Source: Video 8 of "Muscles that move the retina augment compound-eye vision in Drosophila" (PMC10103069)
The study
Drosophila have two muscles attached near each retina, beneath lenses fixed to the head. The authors track retinal position in tethered flies and test how it relates to visual stimuli, visual-neuron activity and behaviour.

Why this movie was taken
To record both retinas in one pin-tethered, flying fly, head glued to thorax, inside a panoramic LED display showing different stationary scenes. Genotype is not given. The bright spot in each eye image is the deep pseudopupil, a virtual image of photoreceptors seen with near-infrared light the fly cannot see; it serves as the readout of retinal position. Top: the two eye views, with blue (right eye) and orange (left eye) dots, probably the tracked centre. Top centre: apparently the current scene (fine grey texture at first frame, vertical stripes at last), above a small camera view of the head. Below: position traces for left eye (orange) and right eye (blue), and left-minus-right wingbeat amplitude (L-R WBA, white; wing steering). The vertical line probably marks the current time. Scale bars: ~5°, 1 s, 1 au. Playback 2x; no clock.

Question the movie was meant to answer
What, if anything, do the two retinas do while the scene is stationary, and does it differ between scenes?

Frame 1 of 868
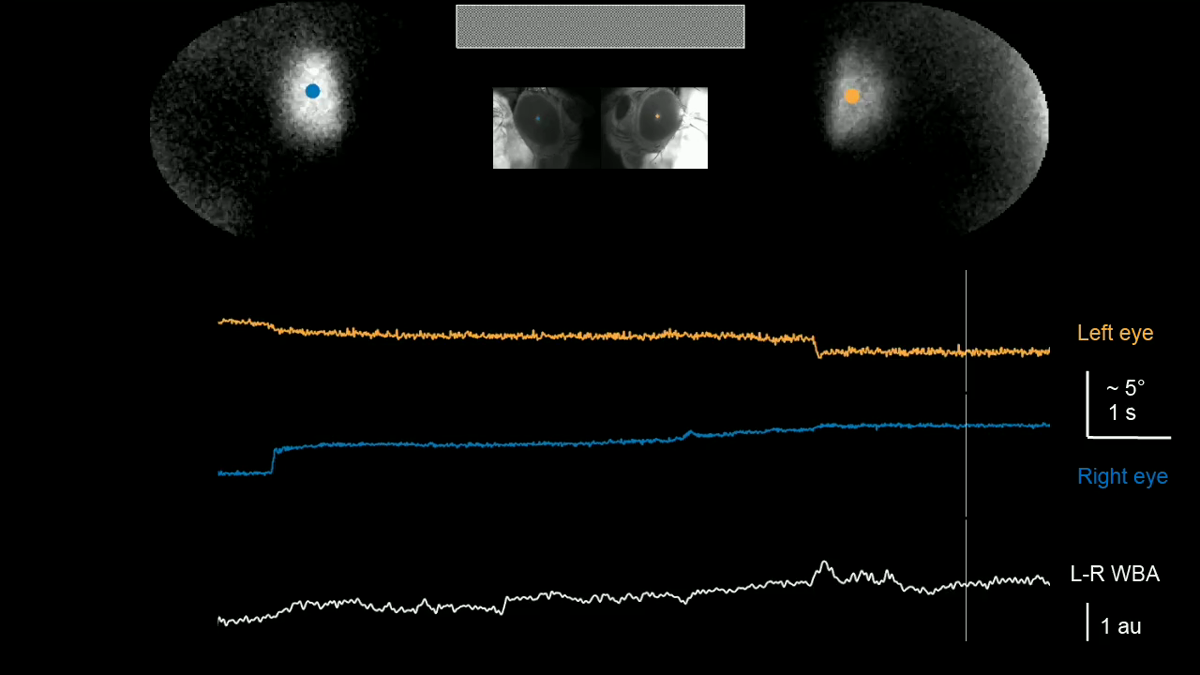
In the fly's compound eye, lenses built into the head cuticle cannot turn, but the retina beneath them can. Two muscles attached near each retina pull the photoreceptors sideways relative to the lens optics, so every photoreceptor's line of sight shifts together without the eye surface moving. The deep pseudopupil, an upright virtual image of photoreceptors from neighbouring ommatidia, moves the same way as the retina; because each lens inverts, the lines of sight swing the opposite way (PMC8944591). With head glued to thorax, the retinal muscles are the fly's main way to redirect its gaze, while wingbeat difference reports only the turns a pinned fly attempts. The experiment asks whether motor neurons drive the retinas when nothing outside moves, and whether scene structure matters.

Now, facing a fine, nearly uniform texture, both retinas are holding still: the traces are flat around the current time. Steady muscle tone or passive elasticity could hold them there. The preceding seconds show they are not inert. The right retina stepped abruptly by roughly 1.5–2° while the left only drifted, and later the left jumped by over 1° with little change in the right, so the two can move separately. That left jump fell close to a bump in wingbeat difference, perhaps a shared steering command, though one coincidence proves little.

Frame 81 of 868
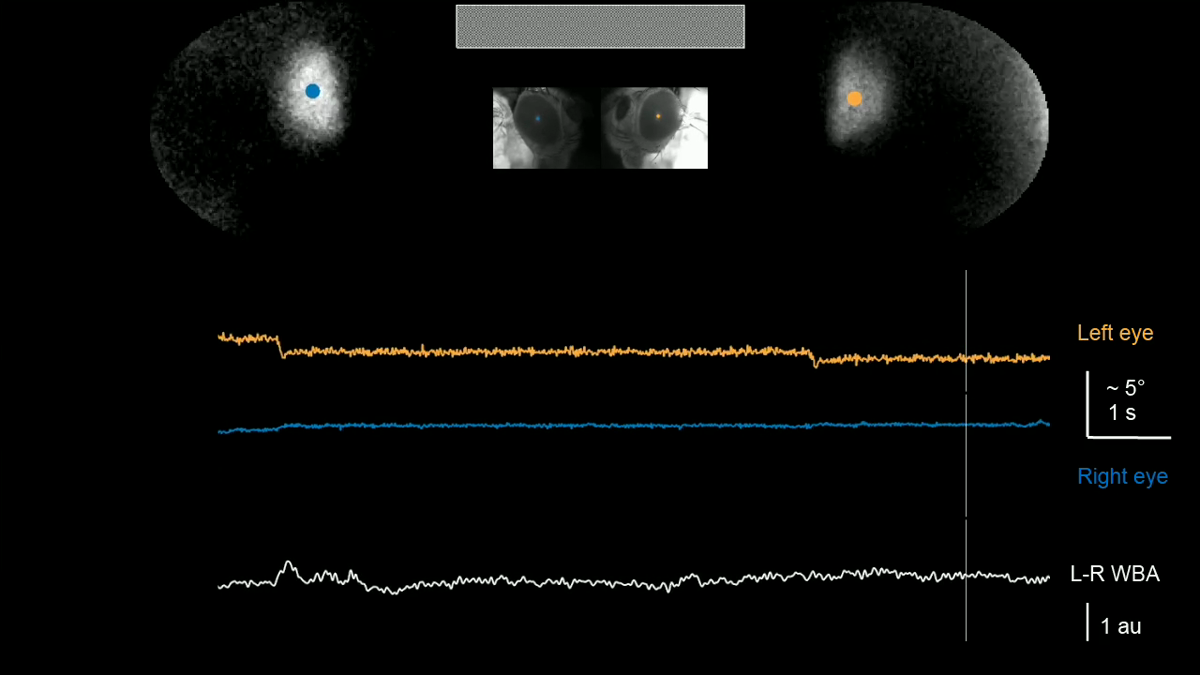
The left retina makes another small, quick shift while the right stays almost still, although the textured scene has not changed. The left trace swings about 1° within roughly a tenth of a second, then falls back to settle about 0.5° from its start, and the left pseudopupil is slightly displaced with it. Its previous jump, about 6 s earlier, went the same way and overshot similarly. A brief motor-neuron burst followed by weaker sustained drive would produce this shape; so would elastic recoil after a twitch, and position alone cannot separate them. The retina then holds its new position, so some force must be balancing the tissue's elasticity.

Wingbeat difference shows no distinct bump at this shift, which weakens the idea of a shared steering command. With no scene motion to trigger it, the movement is probably generated internally. It is a small fraction of the roughly 5° between neighbouring ommatidial axes known from other work, so it would shift the image only slightly across each photoreceptor.

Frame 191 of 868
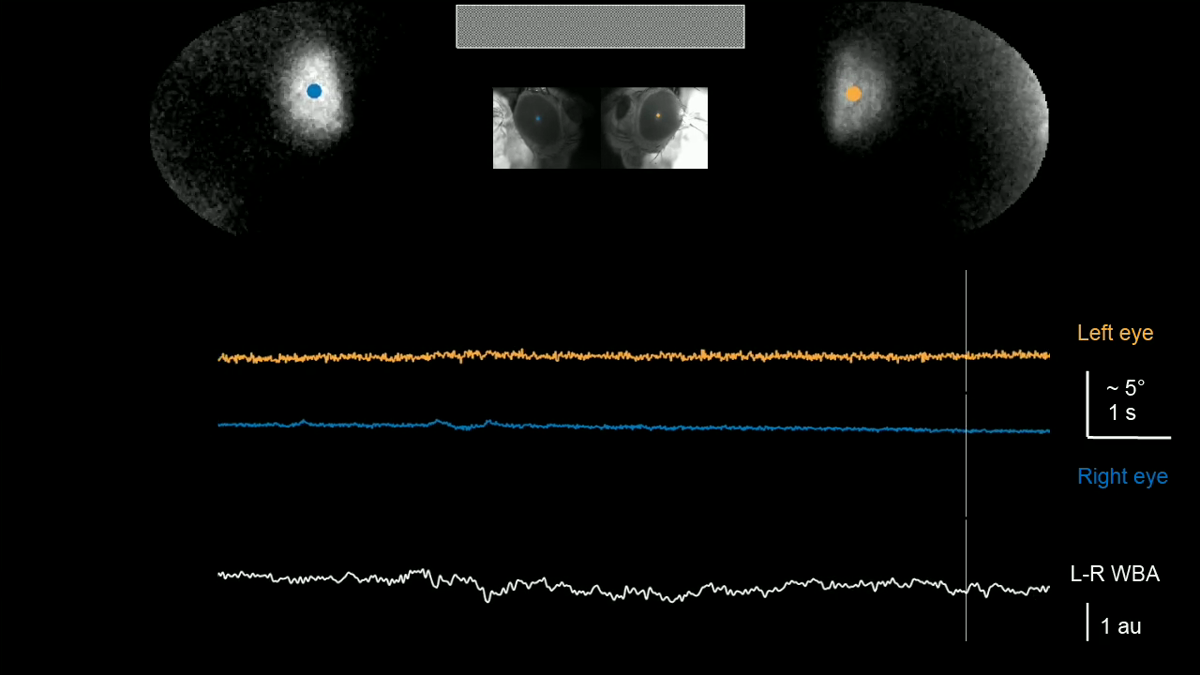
Both retinas now mostly hold their gaze on the unchanged textured scene, with no jump like the earlier ones in about 9 s. The left retina has stayed near its new position for over 10 s, which argues against a simple twitch followed by full recoil. Sustained muscle tone, or a passive new resting point, could keep it there.

The right retina makes two brief flicks of about 0.3°, roughly 0.6 s apart, with a slight dip between them. They fall during a drop of nearly 1 au in wingbeat difference, meaning the left wing's stroke shrinks relative to the right's. This partly revives the shared-command idea, although a small mechanical jolt could couple wings and eye. A similar flick earlier has no such clear wing change.

The right retina then drifts about 0.5° over several seconds while the left holds steady, probably as tone changes slowly in one or both of its muscles.

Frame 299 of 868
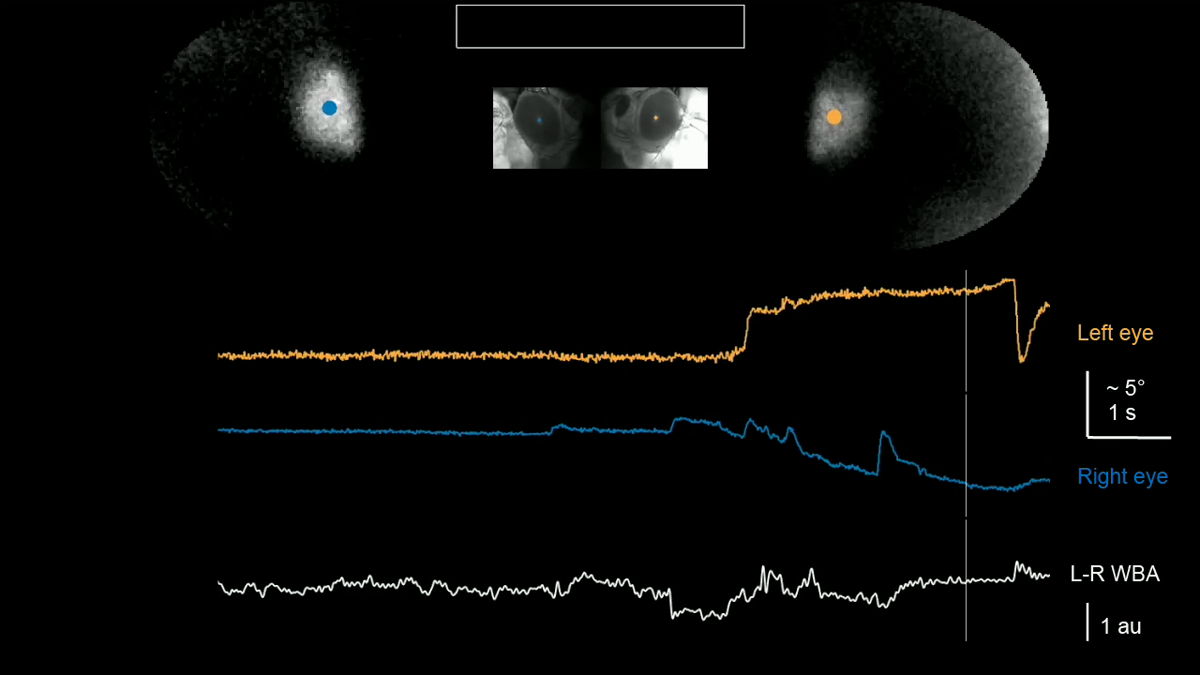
In darkness the retinas lose their steady position and slide downward and toward the head's midline. One movement comes first: about 0.6 s before the textured scene disappears, the right retina steps about 1° outward and 1° down as wingbeat difference falls about 0.6 au. This cannot be a light-off startle, so an internal command probably drove both. About 0.3 s after darkness begins, the left retina jumps about 3.5° inward while the right flicks about 1° outward, a conjugate pair toward the fly's right. The left then creeps to about 5° inward, and the right drifts inward by a similar amount, interrupted by an outward flick of about 3° that soon decays. As the retinas converge, the two eyes' lines of sight spread apart. The downward shift is just as large, about 6° in the left eye and 4.5° in the right on the traces' scale, with the head motionless.

Fast jumps suggest motor-neuron bursts; slow creep suggests changing muscle tone. Without contrast, visual feedback that normally opposes drift may be lost, letting internal drive or unbalanced tone pull the retinas away. Photoreceptors also contract in response to light without muscles (PMC5584993), but losing that contraction would hardly explain jumps and seconds-long drift in both eyes. One transition cannot separate these causes.

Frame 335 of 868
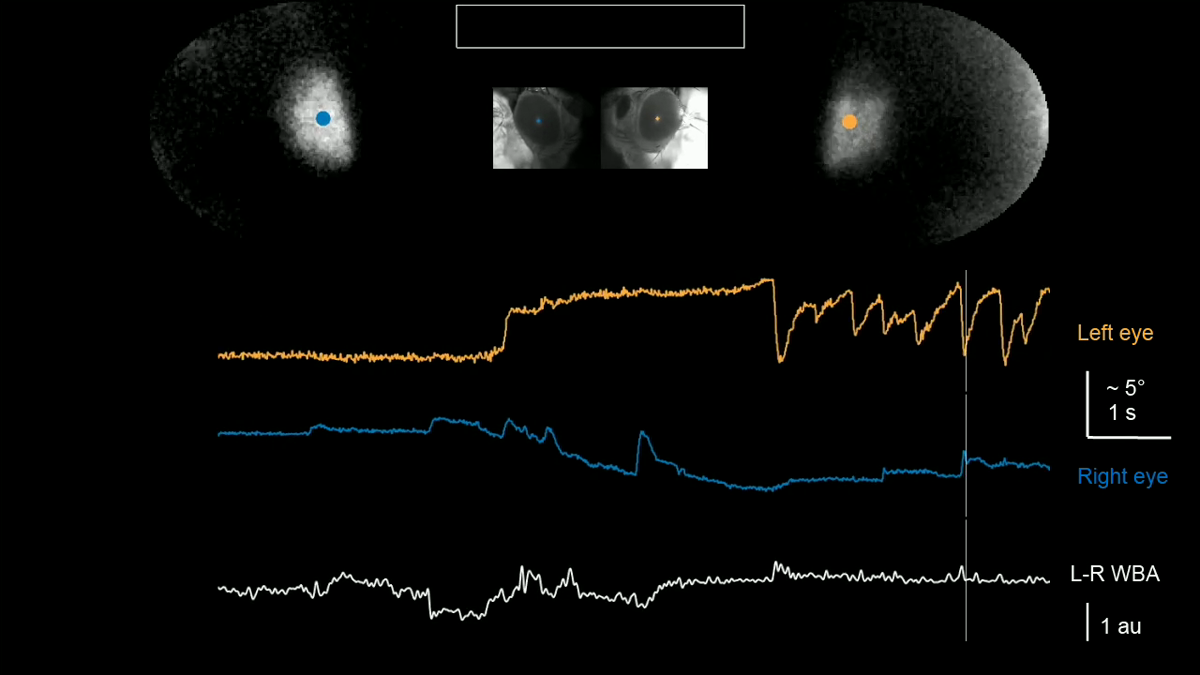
The left retina has turned from slow drift to a repeating sawtooth in the dark. It first snaps about 6° outward, horizontally almost back to its position before the dark scene, then creeps toward the midline and is repeatedly reset at about two per second, by roughly 1° to over 5°. With that first snap both retinas also drop about 2° further and stay there, now some 7–8° below their level under texture, so the snap does not restore the earlier gaze. With no scene motion to drive it, this nystagmus-like rhythm is probably internal; lost visual feedback alone could explain drift but not the sharp resets. Each reset is probably a motor-neuron burst to one muscle. The slower return could be elastic recoil, as the decelerating recovery after the first snap suggests, or tone in the opposing muscle.

The right retina's inward drift stops and partly reverses. It steps outward by nearly 1° with one left reset and flicks about 2° outward with the latest, so some commands seem shared as mirror-image movements, though most left resets have no clear partner. Wingbeat difference is flat except for brief rises below 1 au at the two largest resets, so the rhythm involves little sustained steering.

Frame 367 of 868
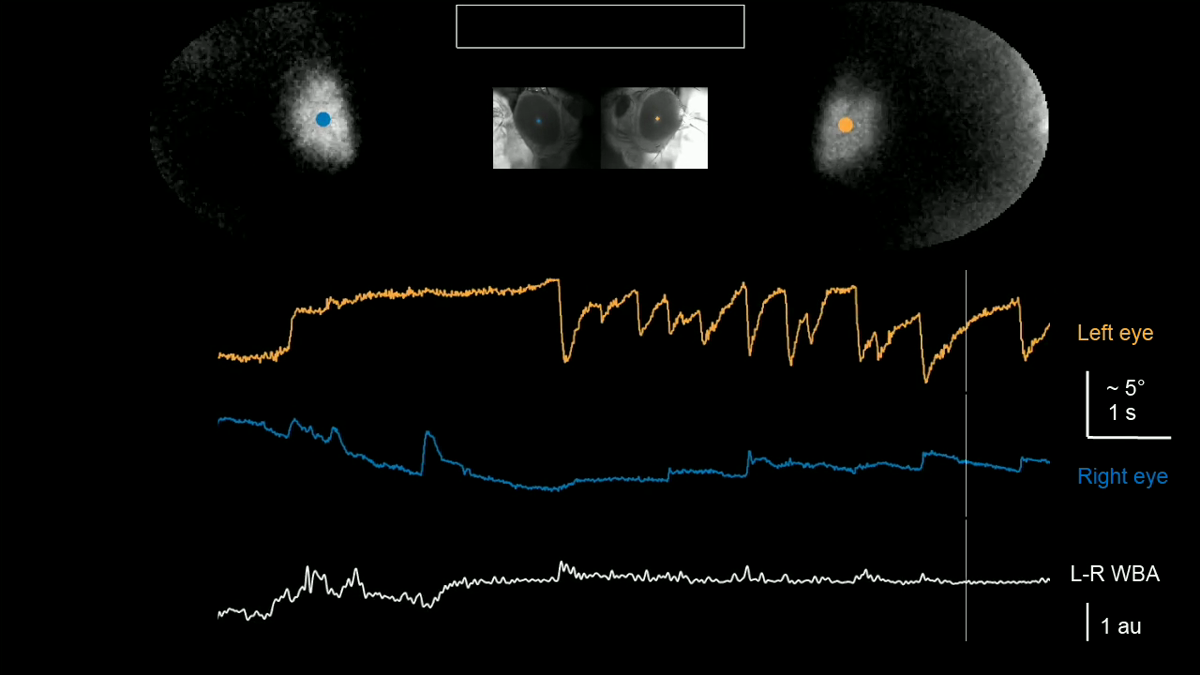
The left retina keeps up its sawtooth in darkness, making five fast outward resets in about 2.5 s (roughly 2–5.5° each), then slowing, with the next one about 1.2 s after the fifth. Without scene motion, the rhythm is probably driven internally and its pace is not fixed.

The returns favour elastic recoil or steady opposing tone over an actively ramped slow phase. Two flatten near the same inward position for a fraction of a second before the next reset, and the latest return decelerates. The fifth reset starts about 2° short of that plateau, so reaching a set position is not needed to trigger the burst. It ends about 2° beyond the pre-dark horizontal position, while both retinas stay far below their earlier height, so it does not simply restore the earlier gaze.

The right retina steps outward about 1.3° with this 5° reset and relaxes afterwards, yet it moves at most 0.4° with two slightly larger left resets of about 5.5°. Mirror-image drive is therefore recruited on some bursts and not others, and burst strength does not decide which. Wingbeat difference rises only briefly, by up to about 0.3 au, so these movements hardly involve steering.

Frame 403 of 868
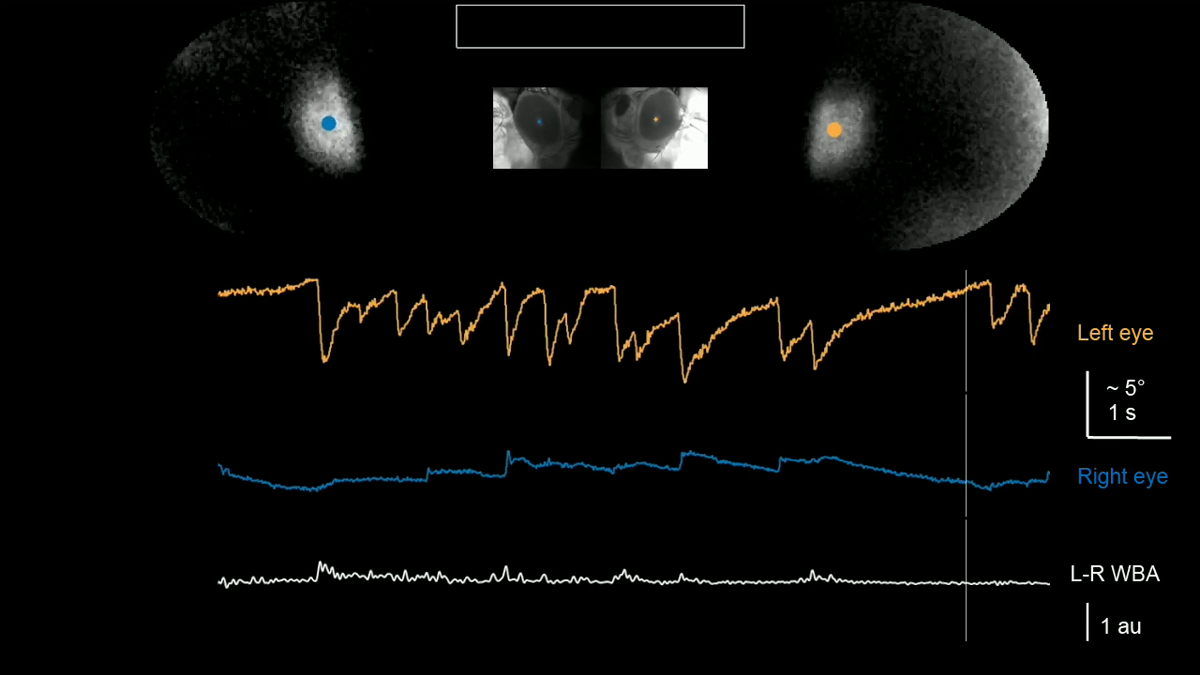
The left retina's sawtooth pauses in the dark, and both retinas drift back toward the midline. The left makes two outward resets about 0.4 s apart (roughly 4.5° and 3.5°), then creeps inward by about 6° over nearly 2 s. After about 0.5 s of fast return at some 7° per second, it slows to a nearly steady drift of about 1.5° per second. Elastic recoil probably explains the fast part; slow viscoelastic creep or gradually changing muscle tone could explain the rest. The drift reaches the earlier plateau without flattening, so that plateau is not a fixed mechanical limit, and the earlier case for elastic recoil or steady tone alone is weaker.

The right retina steps outward about 0.8° with the first reset, barely responds to the second, then drifts inward about 2°. Both pseudopupils shift medially, so when bursts are absent the retinas probably share a slow tendency to converge, which turns the two eyes' lines of sight apart. Wingbeat difference rises only about 0.3 au with the second reset, not the first, so retinal coupling and wing coupling can separate.

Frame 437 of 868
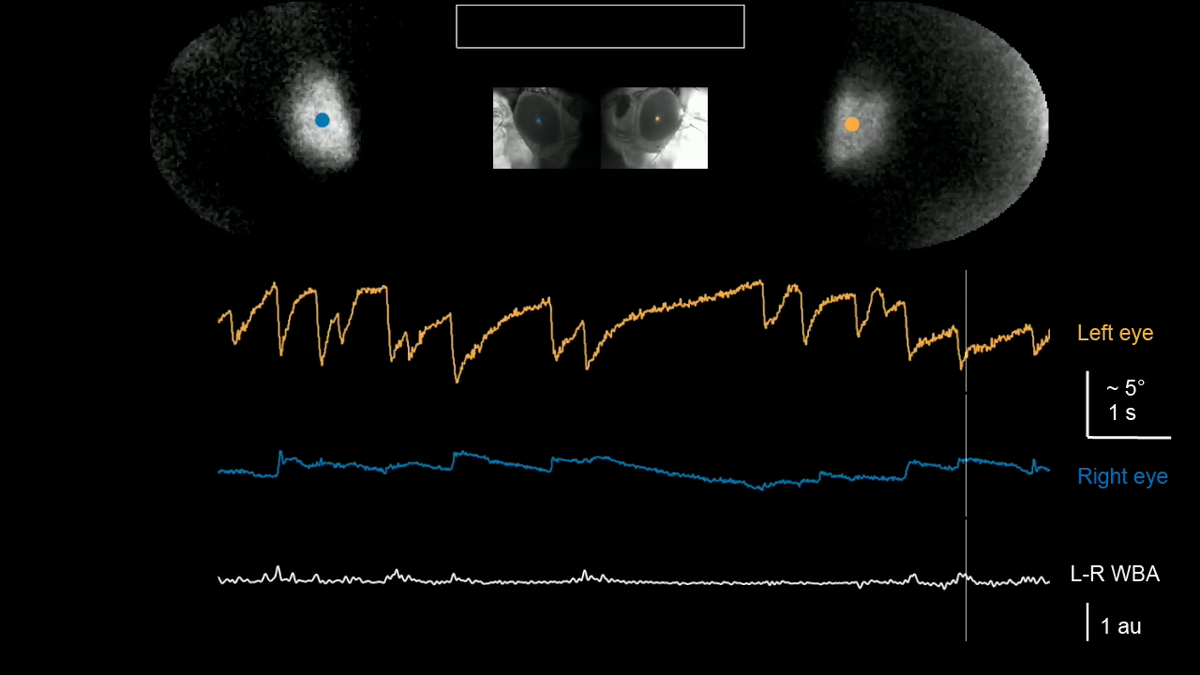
The left retina resumes its sawtooth in darkness, but its return behaviour changes partway, leaving both retinas turned outward. Three outward resets of about 3–4.5° recover most or nearly all of the way toward the earlier inward position within about half a second. After a smaller reset, a jump of about 4.2° regains only about 2° in half a second, and another of about 3° follows. The right retina steps outward by about 1.3° and 0.7° with those last two, then largely holds, so both pseudopupils now sit more laterally. Both also rise a little, the left by about 1.5°.

A fixed elastic recoil should have brought the left retina back equally after similar-sized jumps. Probably these last bursts are followed by sustained outward muscle drive, or opposing tone has fallen.

An earlier reset of the same 4.2° size had no simultaneous right partner, only a 0.6° right step about 0.2 s later, which again shows that coupling does not simply follow burst strength. The simultaneous pairs also bring small wingbeat rises of about 0.2–0.3 au, hinting at a broader motor command that the preceding resets lack.

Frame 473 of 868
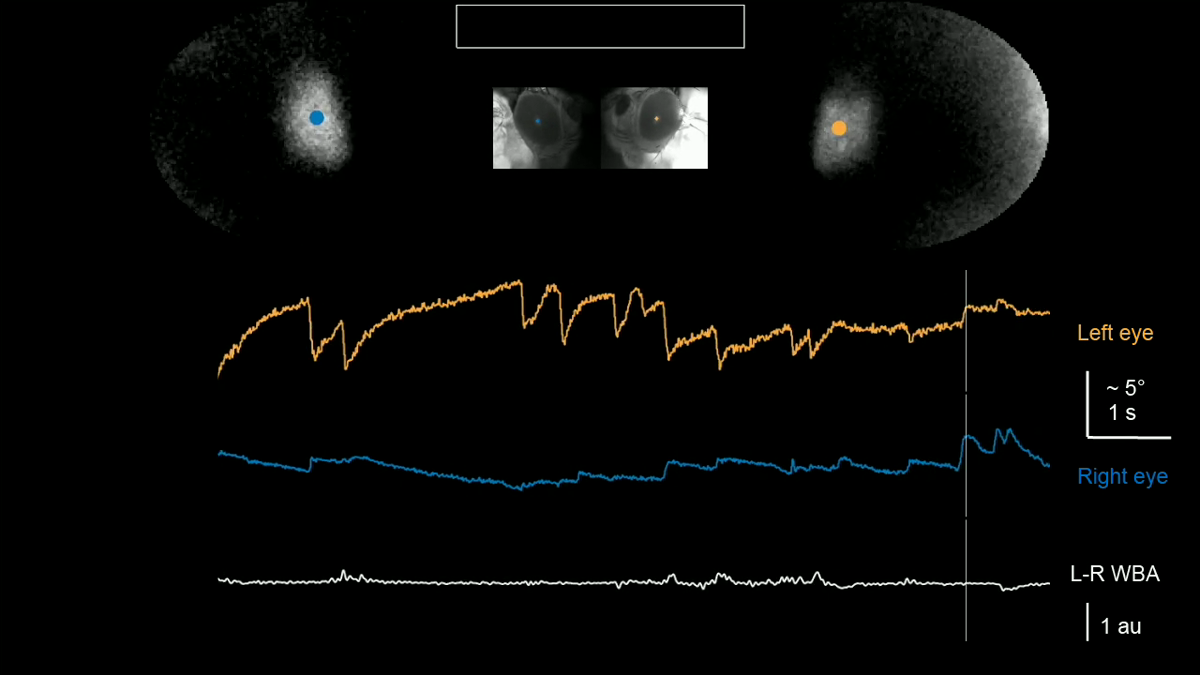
The left retina's sawtooth dies down in darkness, then both retinas jump in a different pattern. Two outward resets of about 2° come only 0.2 s apart, and the left retina then holds for about a second some 3.5° lateral to its earlier inward extreme, with just one 1° reset. This supports a change in sustained muscle tone: if only the bursts had stopped, it should have crept farther inward, as before.

At that 1° reset the right retina also steps outward about 1°, so even weak bursts can be paired. Then, within about 0.1 s, the right retina jumps about 2.7° outward while the left shifts about 1.2° inward. Both pseudopupils move toward the fly's right, a conjugate shift unlike the earlier mirror-image pairs. The motor neurons are therefore probably not locked into one bilateral pattern. Wingbeat difference stays flat, arguing against a steering command and weakening my suggestion that paired movements reflect a broader motor command.

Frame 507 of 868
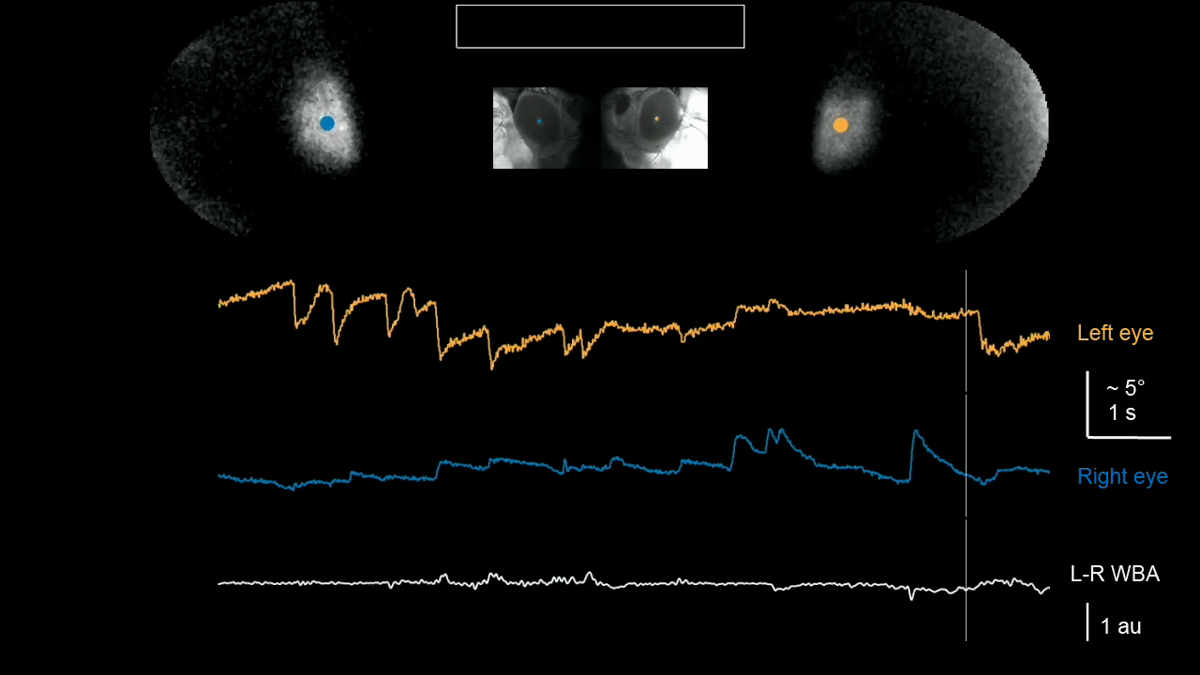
In the dark, rapid activity shifts from the left retina to the right, so the sawtooth does not belong to one eye. The left retina stays within about 1° for nearly 3 s, apart from a small inward bump, while the right makes two outward flicks 0.15 s apart. The left bump accompanies the first, briefly repeating the conjugate pattern. The right retina then drifts inward and jumps outward by nearly 4° with only a slight, gradual left change, so bursts can recruit one eye almost alone.

After that jump the right retina returns most of the way within about 0.65 s, fast then slower, and its pseudopupil ends up more medial. A brief muscle twitch followed by elastic recoil fits best here, although opposing tone could contribute.

Wingbeat difference dips about 0.15 au at the paired flicks and about 0.3 au at the large jump, opposite in sign to the rises with some left resets. This revives a weak, side-specific link to steering, in which each attempted turn goes the way the moving eye's lines of sight swing. Mechanical coupling remains possible, and the right jump just before these lacked a wing response.

